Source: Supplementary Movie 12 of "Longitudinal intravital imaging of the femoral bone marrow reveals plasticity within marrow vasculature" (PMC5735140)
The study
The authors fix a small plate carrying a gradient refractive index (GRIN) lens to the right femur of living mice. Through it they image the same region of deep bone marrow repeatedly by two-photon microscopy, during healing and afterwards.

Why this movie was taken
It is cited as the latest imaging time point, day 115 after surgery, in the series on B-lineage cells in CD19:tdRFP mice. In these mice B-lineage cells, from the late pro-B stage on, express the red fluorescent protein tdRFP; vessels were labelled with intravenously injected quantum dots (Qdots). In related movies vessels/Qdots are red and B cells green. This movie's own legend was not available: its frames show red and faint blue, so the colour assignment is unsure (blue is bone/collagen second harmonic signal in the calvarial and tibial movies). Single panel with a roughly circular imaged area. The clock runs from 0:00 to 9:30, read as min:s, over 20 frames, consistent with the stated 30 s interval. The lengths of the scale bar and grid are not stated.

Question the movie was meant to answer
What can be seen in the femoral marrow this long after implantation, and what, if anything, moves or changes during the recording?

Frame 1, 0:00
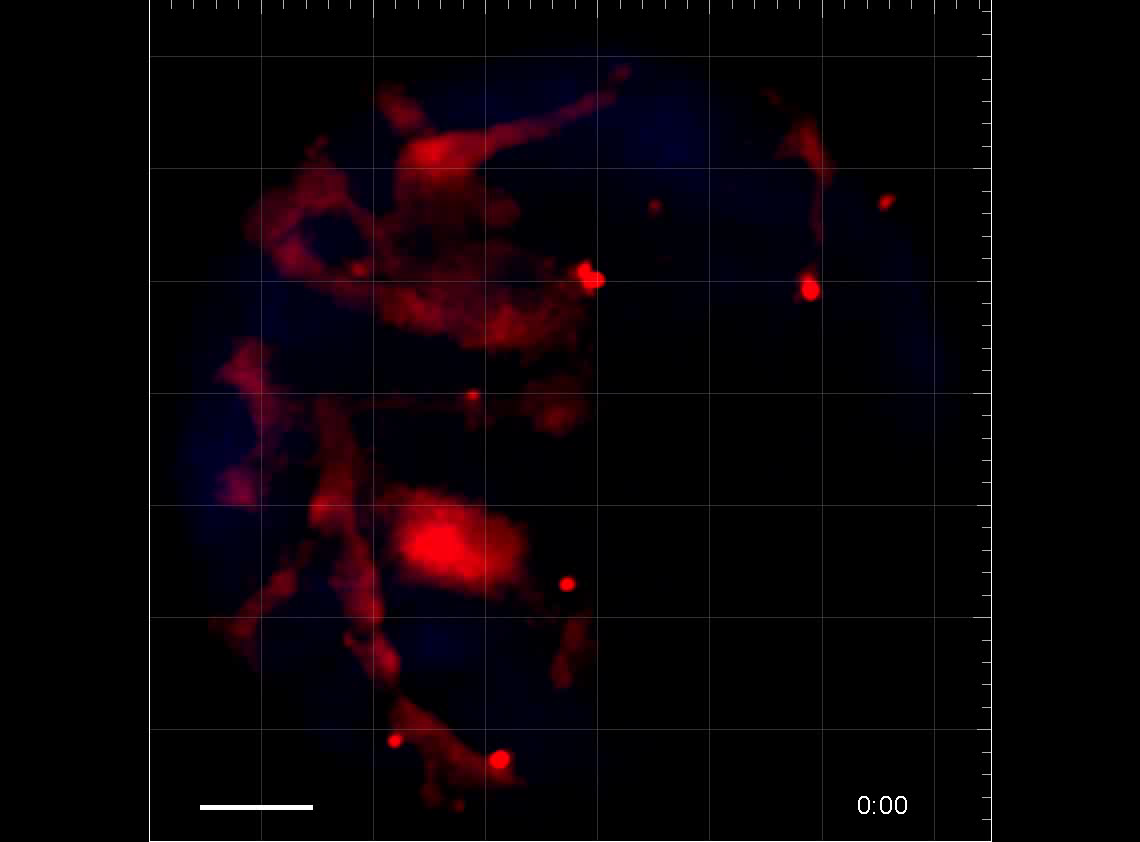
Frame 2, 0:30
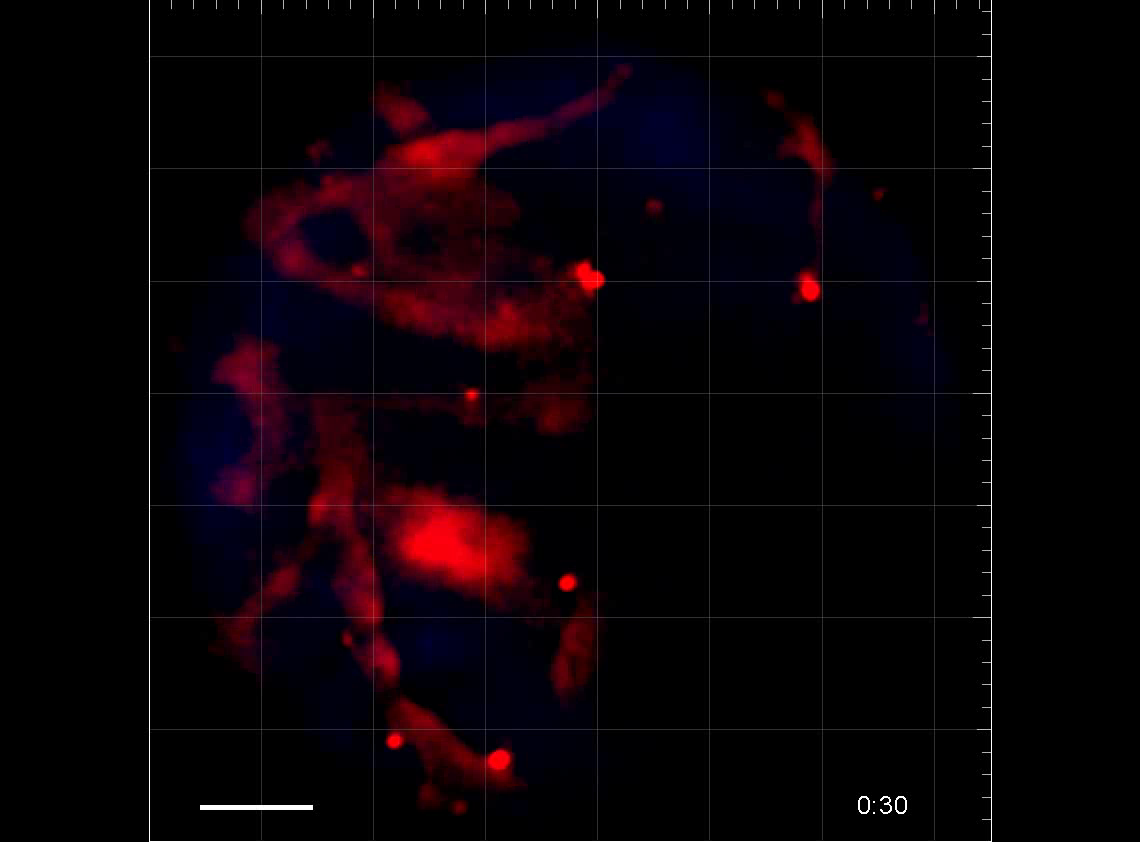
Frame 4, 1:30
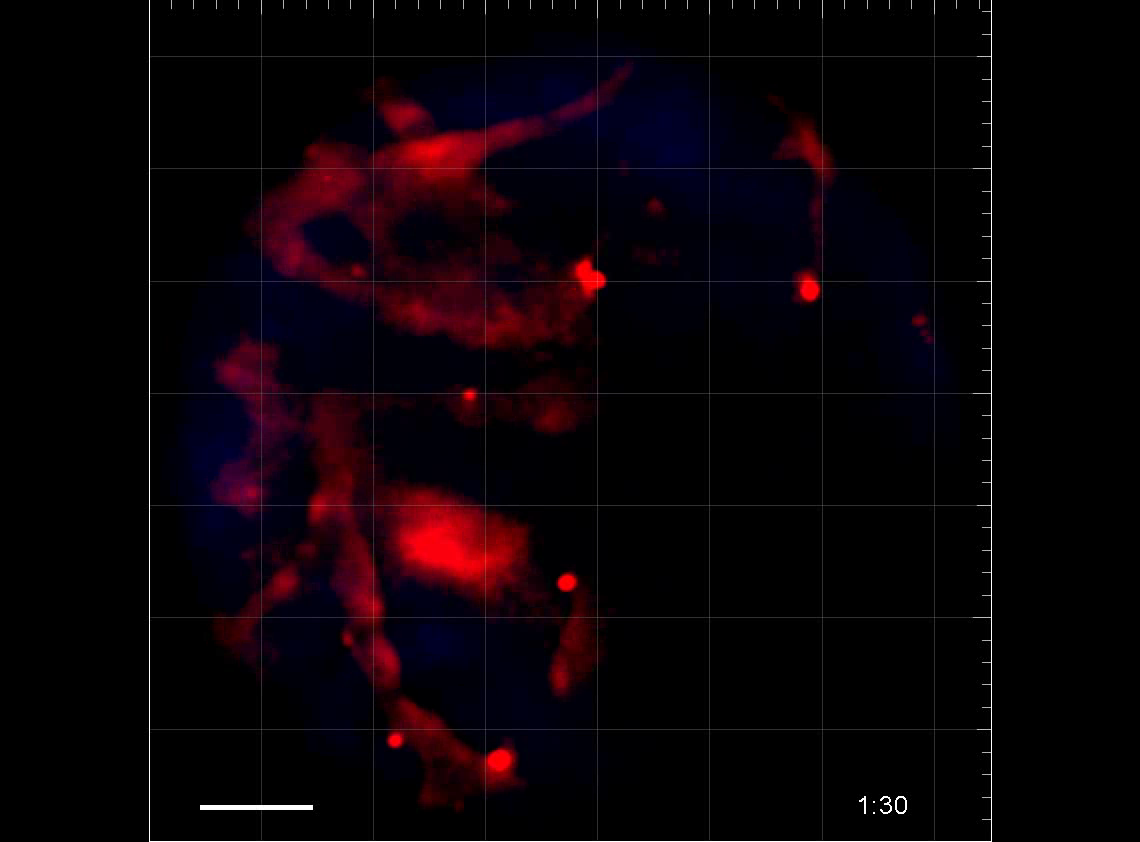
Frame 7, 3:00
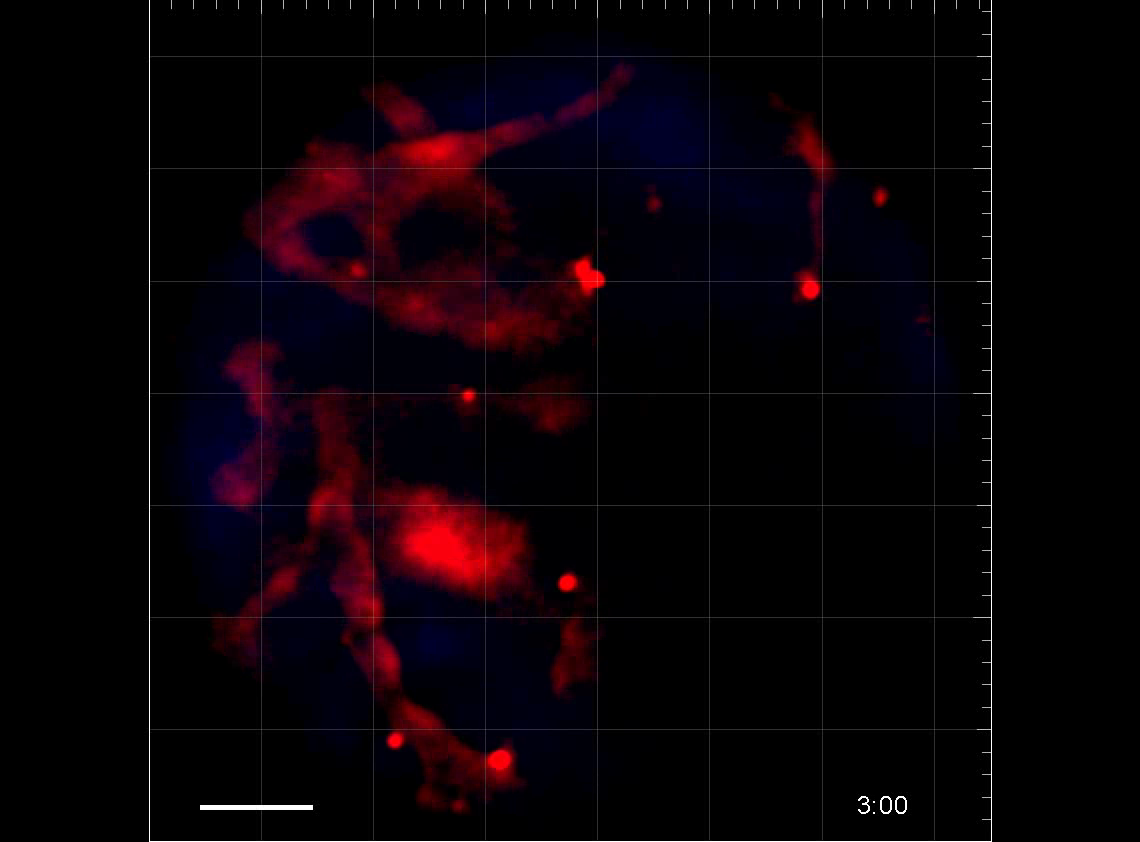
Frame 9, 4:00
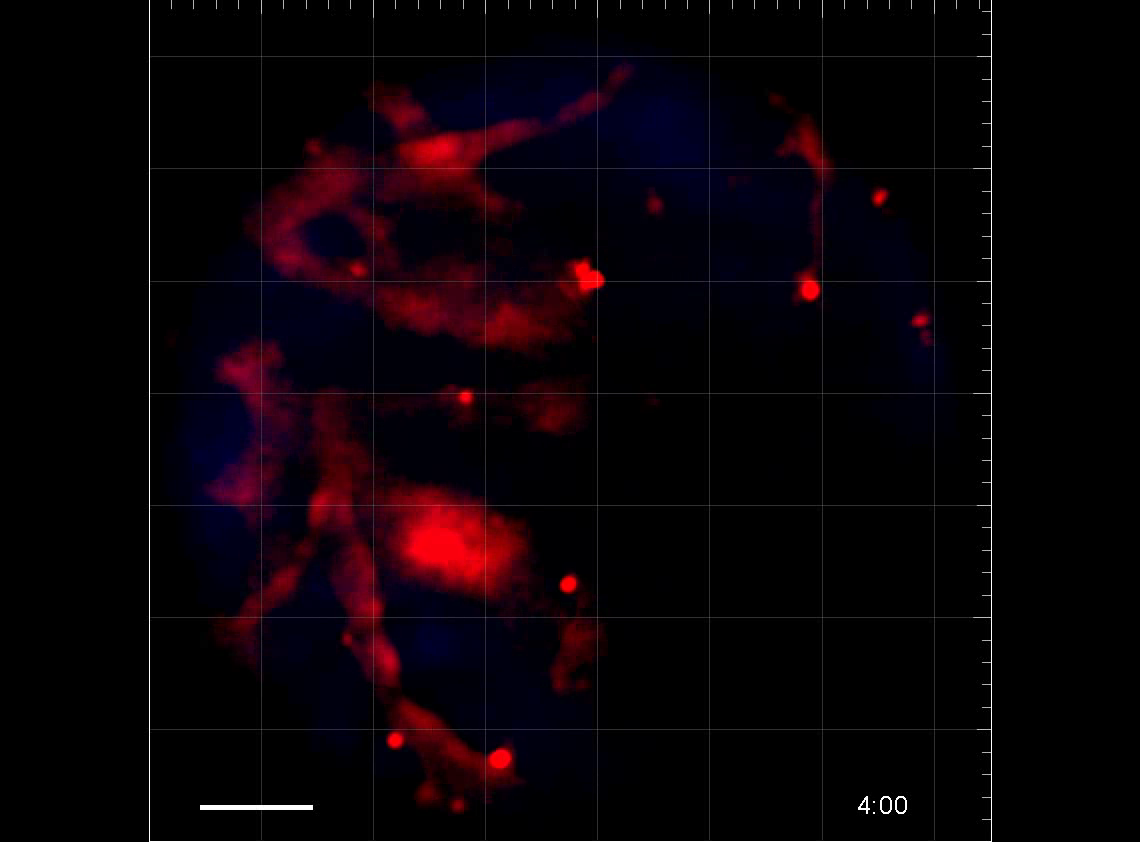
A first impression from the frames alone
One compact body moves steadily one way, apparently along a faint labelled strand, while its neighbours stay lodged. Seen: from 0:00 to 9:30 the body shifts by nearly twice its starting width, in small steps without reversal. The vessel-margin pair and lower bright bodies barely move, so whole-field lateral drift cannot explain it. A faint labelled strand seems to run past it between the upper end of the lower vessel and a hazy patch, and the displacement is mostly along that line, with a small departure to one side. Inference: the cell could be crawling inside or against a thinly filled sinusoid rather than through open parenchyma. It also brightens and enlarges, so an oblique object rising through the imaged depth is a real alternative. Identity (tdRFP B-lineage cell or Qdot-laden phagocyte) is open.

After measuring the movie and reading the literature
Tiny bright clump creeps and grows in marrow
In a 9.5-minute film of living mouse thigh-bone marrow, one of eight trackable bright spots crept about 3.6 µm in one direction and grew while the other seven stayed put; what it is, and what moved it, could not be tested.

What is seen. One of eight bright puncta that could be followed through all 20 frames creeps across the field; the other seven shift 0.18-0.73 µm. Using the published 20 µm scale bar, it travels 3.63 µm net in 9.5 min, about 0.38 µm/min, with all 19 steps leftward. Vessels are registered to about 0.1 µm, so field drift is excluded. Its trailing edge retreats 2.49 µm, so this is translation and not merely one-sided growth. The first reader's observation holds.

Two corrections. The body begins about 1.6 µm across and its bright area grows to about 4.3 µm, with a saturated core and late merging with a neighbour. It is smaller than a lymphocyte when first seen. And it is not alone: a second punctum, visible by frame 5, brightens and keeps a near-constant offset of about 2.7 µm while both move. A shared carrier or a single clump would both do this.

The strand is real but faint. The body starts about 1.2 µm off its line and approaches at about 22°. With 6 µm z-steps and about 8 µm axial blur, overlap in projection does not place it in or against a vessel.

What is untested. The film holds no depth data, no spectral separation and no cell marker, so cause and identity cannot be told. I lean to Qdot-loaded material in one slow cell (40%), because the authors report leaked Qdots and several compact puncta travel together. A passive clump (28%) fits the near-constant offset as well. A fixed oblique object exposed by depth change (20%) gains some support from modest coupling of step size with signal gain (r = 0.45), but five bright references end near their starting level and two parallel objects would be needed. The apparent parallel rise of a dim punctum (r = 0.80) vanished on detrending (-0.26), while one reference shares fluctuations (0.64). A B-lineage cell is possible (8%): the text cites the movie in that context and the listed emission band is the same.

Repetition is not testable: the three movies searched gave 1, 0 and 0 full-length red tracks.

Known work. Slow monocytes with injected nanoparticles in live skull marrow are published (PMC10919094); usual patrolling is over 20 times faster (PMC5742122). The source figures viewed, including Supplementary Figs 6 and 10, show Qdots but do not follow this movement. It is one small real event with an ordinary candidate explanation.

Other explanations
(1) Passive Qdot clump, nudged by slow flow or by neighbouring cells: about 28%. For: near-constant offset, overlap with the strand, smooth creep; the authors propose passive displacement of stroma and vessels (Fig. 7 legend). Against: needs continued accretion or depth change to explain growth; the strand and vessels do not move with it.
(2) Oblique fixed object exposed by local depth change: about 20%. For: simultaneous brightening and growth, and step-signal coupling r = 0.45. Against: five bright references end at 0.96-1.19; the strand level shows no trend; two parallel oblique objects would be needed. The earlier support from the dim punctum at (655,205) (raw r = 0.80) is only a shared upward trend: detrended r = -0.26. One reference, the stalk body, does share fluctuations with it (detrended r = 0.64), without the rise.
(3) tdRFP B-lineage cell: about 8%. For: the main text cites the movie in its CD19:tdRFP passage and the listed emission band is the same, 593±20 nm; its speed lies within the plotted B-lineage displacement range. Against: the legend names only vasculature and SHG; 1.6 µm starting size.
(4) Whole-field drift, display or splicing artefact: about 4%. Registration is flat and adjacent frames differ.

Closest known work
Nearest: PMC10919094 (opened by passages). Same: i.v. fluorescent nanoparticles in live mouse marrow, found 2 days later with slowly patrolling Cx3cr1-GFP monocytes, particle speeds tracked. Different: calvaria, inflammation, iron particles, cell marker present. Left as new: only the single slow, growing, paired body in deep femur at day 115, with no carrier identified.
PMC5735140 (source, opened): leaked Qdot spheres and slow or sessile B-lineage cells; not this motion.
PMC5742122 (opened): monocyte patrolling at about 7.5-36 µm/min, 20 or more times faster.
PMC6131296 (opened): rapid uptake of i.v. particles by liver endothelium and Kupffer cells; other organ, no creep.
PMC9117931 (opened): macrophage lipid-droplet labelling; not this behaviour.

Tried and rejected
Free two-Gaussian fit swapped components and gave a wrong net motion (5.7 µm in x); replaced by a local centroid. Tracks of dim vessel-embedded spots 'loop', 'ves', 'bot' had unreliable segmentation and were not used. The dim punctum's r = 0.80 as evidence of local depth change failed detrending (-0.26). Pure one-sided growth rejected: trailing edge retreats 2.49 µm. Motion strictly along the strand is not established: 22° tilt, starts off the line. Field drift and frame duplication rejected.

